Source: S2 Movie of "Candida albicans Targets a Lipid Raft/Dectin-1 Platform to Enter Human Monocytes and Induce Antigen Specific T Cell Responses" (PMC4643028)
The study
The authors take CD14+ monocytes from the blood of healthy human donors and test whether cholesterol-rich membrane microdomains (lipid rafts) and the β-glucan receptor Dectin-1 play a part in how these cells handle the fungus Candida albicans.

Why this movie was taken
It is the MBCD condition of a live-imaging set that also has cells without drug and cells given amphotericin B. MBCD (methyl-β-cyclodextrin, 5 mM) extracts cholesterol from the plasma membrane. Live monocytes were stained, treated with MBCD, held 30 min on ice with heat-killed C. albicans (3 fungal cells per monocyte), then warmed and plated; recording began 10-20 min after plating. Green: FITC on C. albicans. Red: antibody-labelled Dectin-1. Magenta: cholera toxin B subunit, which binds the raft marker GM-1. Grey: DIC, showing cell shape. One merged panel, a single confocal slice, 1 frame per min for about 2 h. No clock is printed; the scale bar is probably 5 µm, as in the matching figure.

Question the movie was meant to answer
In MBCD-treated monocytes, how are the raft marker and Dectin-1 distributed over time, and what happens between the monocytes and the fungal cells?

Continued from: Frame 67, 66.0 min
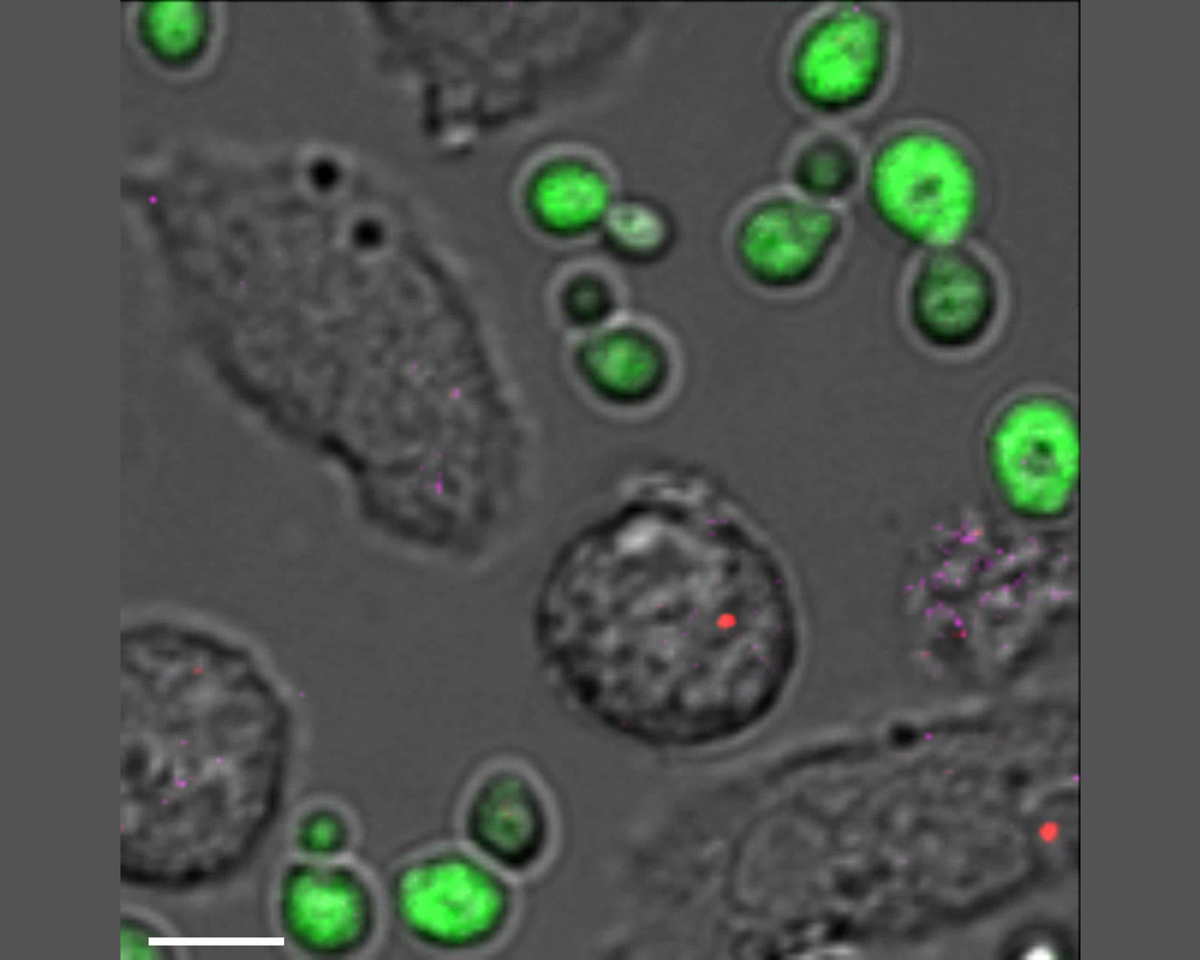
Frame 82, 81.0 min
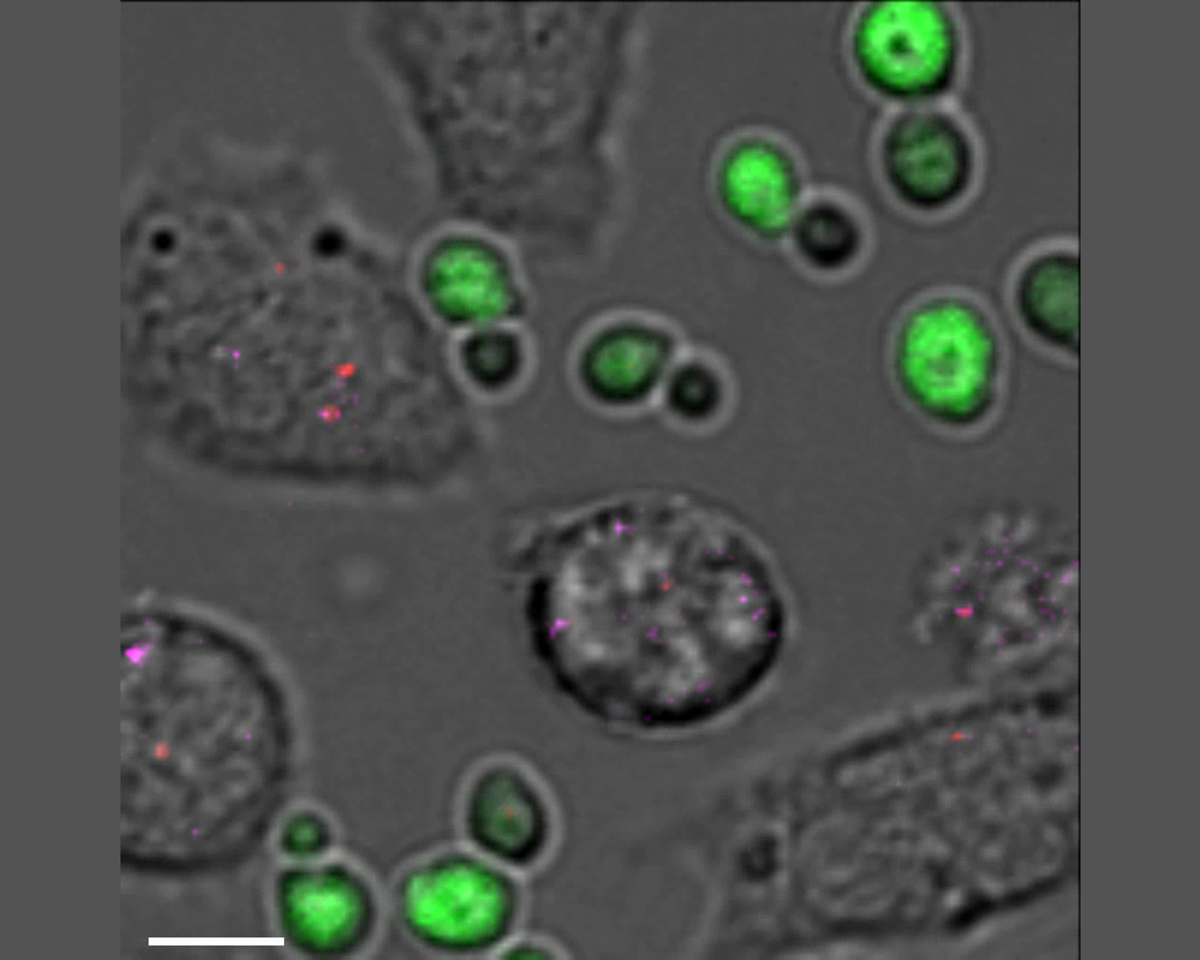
The spread monocyte crawls and remodels, and the upper monocyte advances toward it, but neither encloses the yeast between them. The spread cell draws in its lower tail and broadens, with a thin, ragged veil along its upper edge by 81 min. Its dark bodies separate from about 3 to 6 µm, as vacuoles or droplets carried within the cell might. A budded yeast meets this cell's upper edge at 76 min, stays within about 2 µm while sliding along it, and by 80-81 min is pressed between it and the front of the upper cell, which has pushed forward in starts since 78 min, probably by actin assembly. Even so, no cup forms, and the spread cell's two Dectin-1 foci sit about 5 µm inside at 81 min.

The lumpy monocyte curls out a thin arm at 68 min, swells a smooth lobe of about 5 µm at 71 min and has lost it a minute later, much like its veil at 65-66 min, which favours blebbing. Ragged fringes follow at 74-78 min. Its interior Dectin-1 focus shifts about 2.5 µm toward the margin at 67 min and is gone at 68 min; foci then come and go near that margin at 72-77 min, with no yeast there.

In the left-hand monocyte, a large GM-1 patch without Dectin-1 persists from 69 to 72 min, nearest a bud at 71 min, and is absent at 73-75 min. At 76 min another lies beside Dectin-1, without yeast contact.

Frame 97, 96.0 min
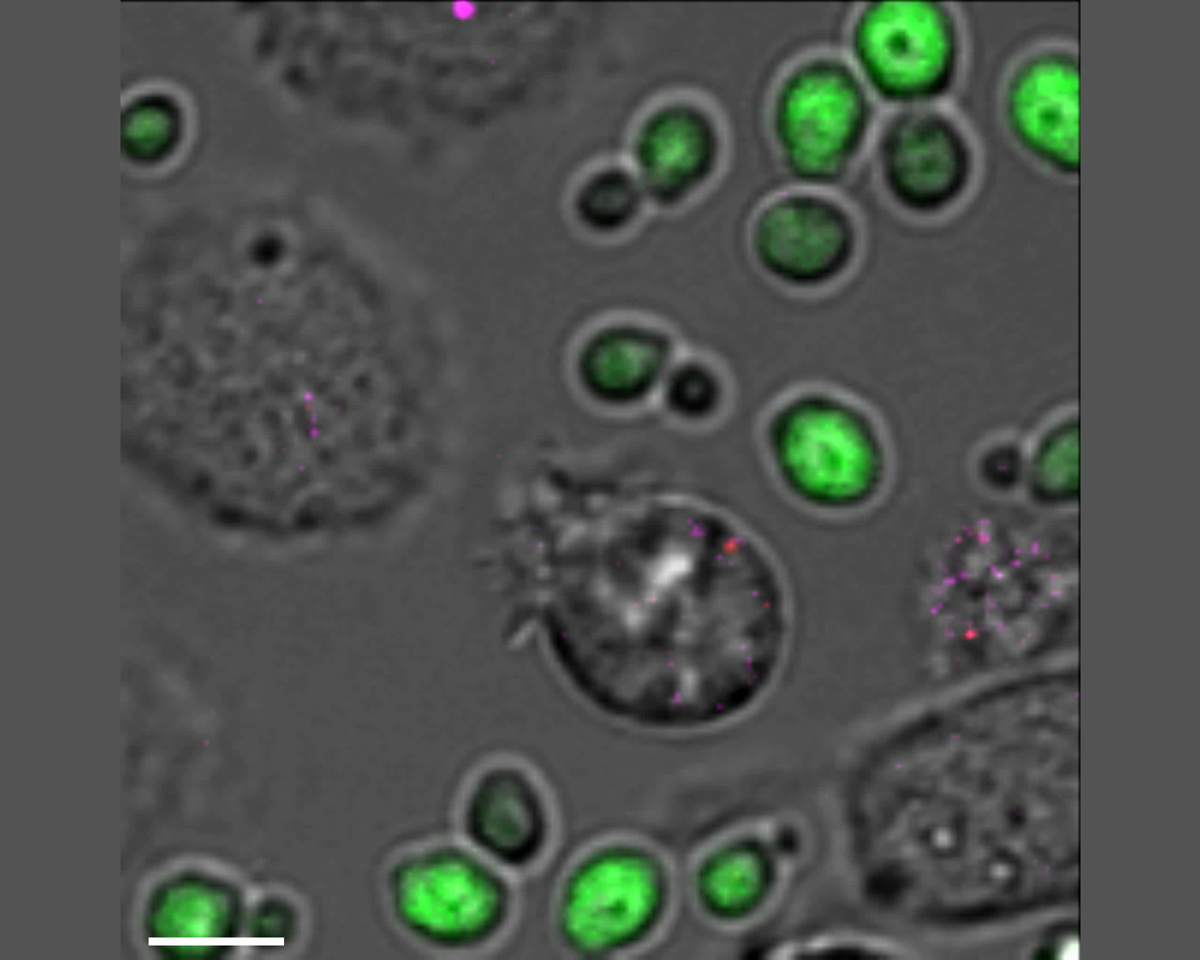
The lumpy monocyte touches two yeasts at once and makes a clear reach for one of them, but holds neither. A large yeast meets its upper margin at 86 and 88 min, while a small budded yeast rolls along its lower margin from about 87 to 90 min, at one point beside a ruffle, with no Dectin-1 or GM-1 gathering there; it has gone by 91 min. At 90 min a bright Dectin-1 focus lies just inside the upper margin, about 2 µm from the large yeast. At 91 min a short pointed process meets that yeast with GM-1 near its base but no evident Dectin-1, and by 92 min the process is gone and the yeast has moved off, leaving Dectin-1 at the margin for two minutes. The receptor is therefore near this side before and after, but not visibly at, the contact. Actin is probably still driving protrusion, as in the ragged fringe at 96 min, but adhesion or cup formation does not follow.

The spread monocyte keeps its budded yeast beside it until 84 min and loses it by 85 min, then rounds into a broad disc; its markers, never at that contact, have faded to a short GM-1 row by 96 min. The upper monocyte meets the spread cell at 85-87 min before withdrawing, and the flattened cell draws in its tapered end.

The left-hand monocyte sprouts spikes at 88 min, then loses contrast, and only a faint trace remains by 91 min. It may have moved away, flattened or left focus; death is not shown.

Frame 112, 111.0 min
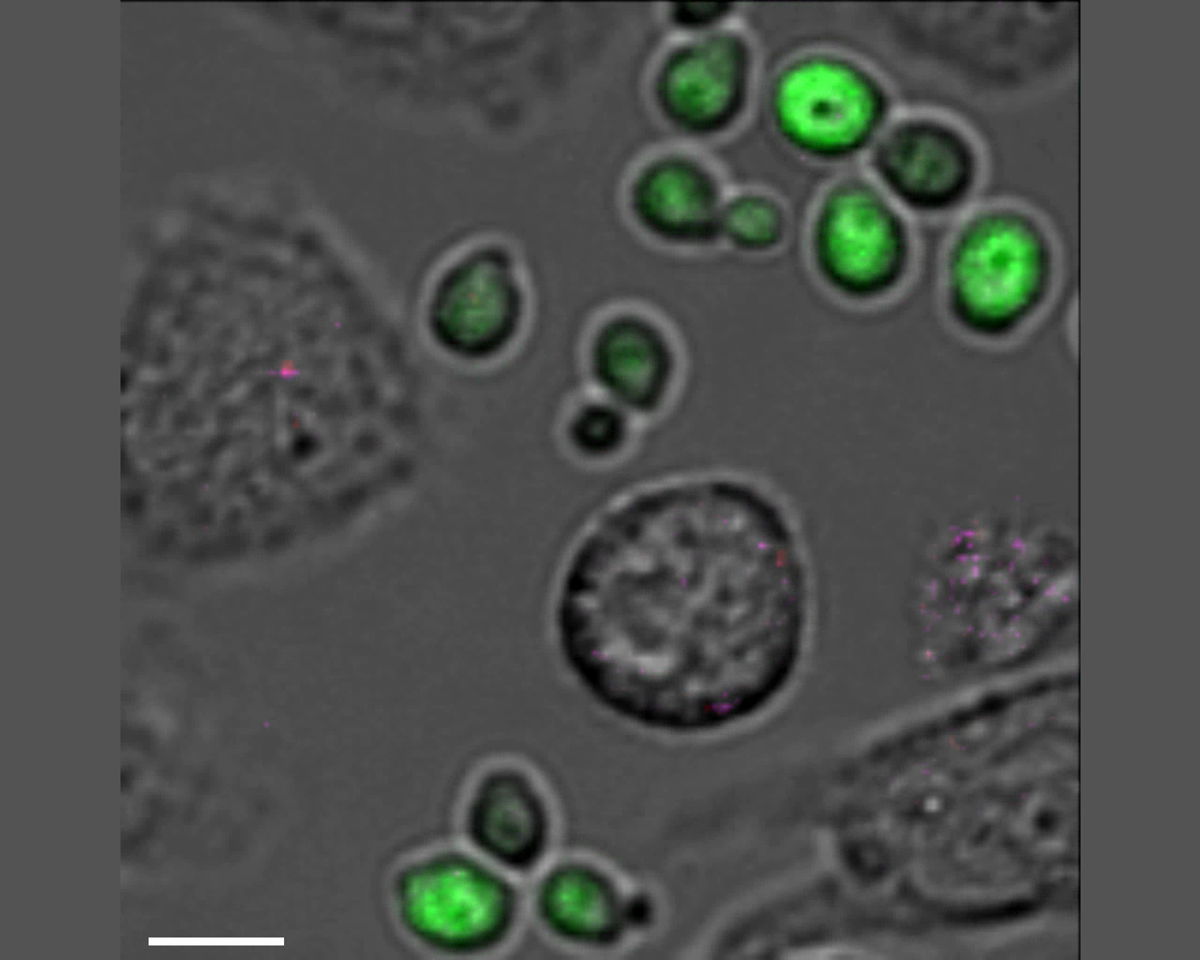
The lumpy monocyte quiets down in steps, becoming a smooth, round cell without taking up a yeast. Its ragged fringe is gone by 97 min, when a straight process of about 3 µm stands on another side; small spikes follow at 99-101 min and faint veils at 102 min. A last ruffle rises at 107 min with a Dectin-1 focus at its base and little GM-1, and is gone a minute later. The body stays about 9 µm wide, arguing against swelling. Actin protrusion has probably slowed while the cortex stays tense, whether temporarily or from drug or imaging stress.

The stuck mother yeast swings its bud onto this cell: at 109 min the bud meets the margin, which is drawn into a low peak there, and by 110-111 min a gap of about 1 µm separates them. The cell's Dectin-1 and GM-1 foci lie elsewhere on its margin, so this touch brings neither adhesion nor recruitment.

In the spread monocyte, Dectin-1 and GM-1 share a small focus that comes and goes between 99 and 111 min, so the earlier fading was not lasting loss. It lies about 5 µm inside, away from the nearby yeast, consistent with an endosome or residual raft. A dark body arcs from the upper margin inward, likely carried by cytoplasmic transport or cell remodelling.

The flattened monocyte regrows a thin tail, which catches no yeast.

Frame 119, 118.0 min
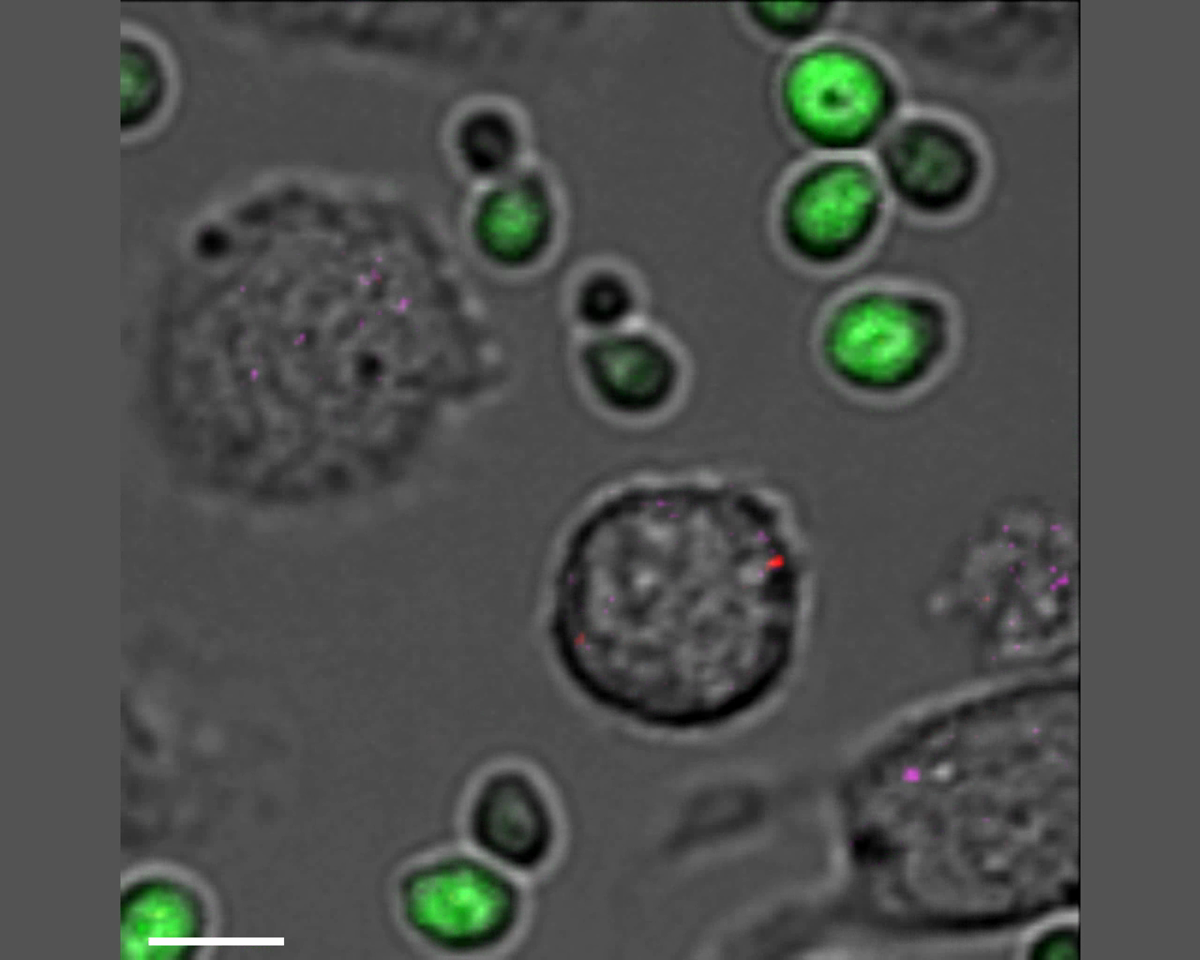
The lumpy monocyte's quiet phase was temporary, and the next contact again fails. The stuck yeast's bud reaches its margin at 112 min and swings away by 113 min without a cup. A small knob, probably a bleb or ruffle, appears at 116 min and goes within a minute; a low fringe follows at 118 min. At 117 min a Dectin-1 focus lights up as a free yeast passes 1-2 µm from the margin, then persists after it leaves. It lacks comparable GM-1 and contact, so recruitment is unproven. A bright Dectin-1 signal lies on a free yeast pair at 113 min, and a still larger one, up to 1.7 µm², over the upper monocyte at 114-115 min. If these are one drifting object, it is an antibody aggregate or shed membrane, a warning that such debris can mimic clusters.

The spread monocyte draws in its far side and rounds, then pushes out a blunt point at 118 min. A budded yeast skirts its edge from 116 min without capture. Its mixed focus drifts, then is lost by 117 min, leaving scattered GM-1.

The flattened monocyte's tail shortens and thins. Across two hours, motility and small marker clusters persist here without visible uptake, whereas in the untreated movie of this set one monocyte already has a yeast inside by 8 min.

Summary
In other work, Dectin-1 gathers where macrophages take up Candida (PMC2583056) and shares lipid rafts with active Syk, whose signalling MBCD reduces (PMC4488469). In these MBCD-treated monocytes, shape change continues for two hours, but no yeast uptake is visible in this slice. Dectin-1 and GM-1 stay mostly in sparse, changing puncta. They overlap at times, as in the left-hand monocyte at 10-16 min, but do not build up at yeast contacts. The round monocyte polarises by 24 min, is compact and round at 55 min, and appears to spread abruptly at 60-61 min. The lumpy monocyte ruffles or blebs, raising a veil at 65 min and a lobe at 71 min that each collapse within a minute. Cells touch yeasts repeatedly, at 6, 18, 39, 76-84, 86-91 and 109-112 min among others, and each contact ends without a cup. The yeasts are dead, so most of their movement is drift; one mother cell is probably stuck to the dish. By 118 min, the cells still protrude weakly.

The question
The movie answers this largely, and the untreated movie sharpens it. With MBCD, Dectin-1 and GM-1 form scattered puncta, usually apart, from 0 to 118 min; the largest labelled patch is about 2.5 µm². The left-hand patch forms at 5 min before the yeast is near, and is smallest when the yeast touches at 13 min. Dectin-1 foci sit at the base of processes reaching yeast at 6, 18 and 39 min, each for about a minute and without a GM-1 build-up. A yeast lying beside the spread cell for about 9 min (76-84 min) draws neither marker. Without drug, a monocyte grips a bud at 6 min and has the yeast inside by 8 min; Dectin-1 encloses it by 10-13 min, with overlapping GM-1, in a patch of 10 µm² or more that lasts beyond an hour. The failure here is thus mainly at holding and enclosing yeast, as expected if rafts help, but each condition is one field, labelling and display may differ, and a single slice each minute could miss uptake. A methylated cyclodextrin also extracts GM1 from rat nerve-ending membranes (PMC9409351), so sparse GM-1 need not mean dispersed rafts. Cholesterol replacement would be needed to show cause.

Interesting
1. The round monocyte seems to switch from compact to broadly spread at 60-61 min. Adhesion to the dish may survive while yeast capture fails. Confidence is low to moderate, because its centre also moves about 5 µm in that minute and cell replacement is possible. Faster imaging with a membrane dye and integrin blockade would test this.

2. The lumpy monocyte's smooth, domed protrusions collapse within a minute (65-66 and 71-72 min). This suggests blebs, but a ruffle is possible. Cholesterol loss weakens membrane-cytoskeleton adhesion in fibroblasts and strengthens it in endothelial cells (PMC3498650), so its direction in monocytes is open. Confidence is moderate for a bleb and low for MBCD as cause. Live actin and membrane markers, with cholesterol restoration and myosin inhibition, would distinguish these.

3. The lumpy monocyte keeps an interior-looking Dectin-1 focus from about 53 to 66 min; it shifts toward the margin at 67 min and is gone at 68 min, without yeast at that site. It could be receptor endocytosed after antibody crosslinking, or an aggregate; a surface cluster above or below is also possible. Confidence is low to moderate. Fab labelling, an isotype control, endosome markers and z-stacks would test this.

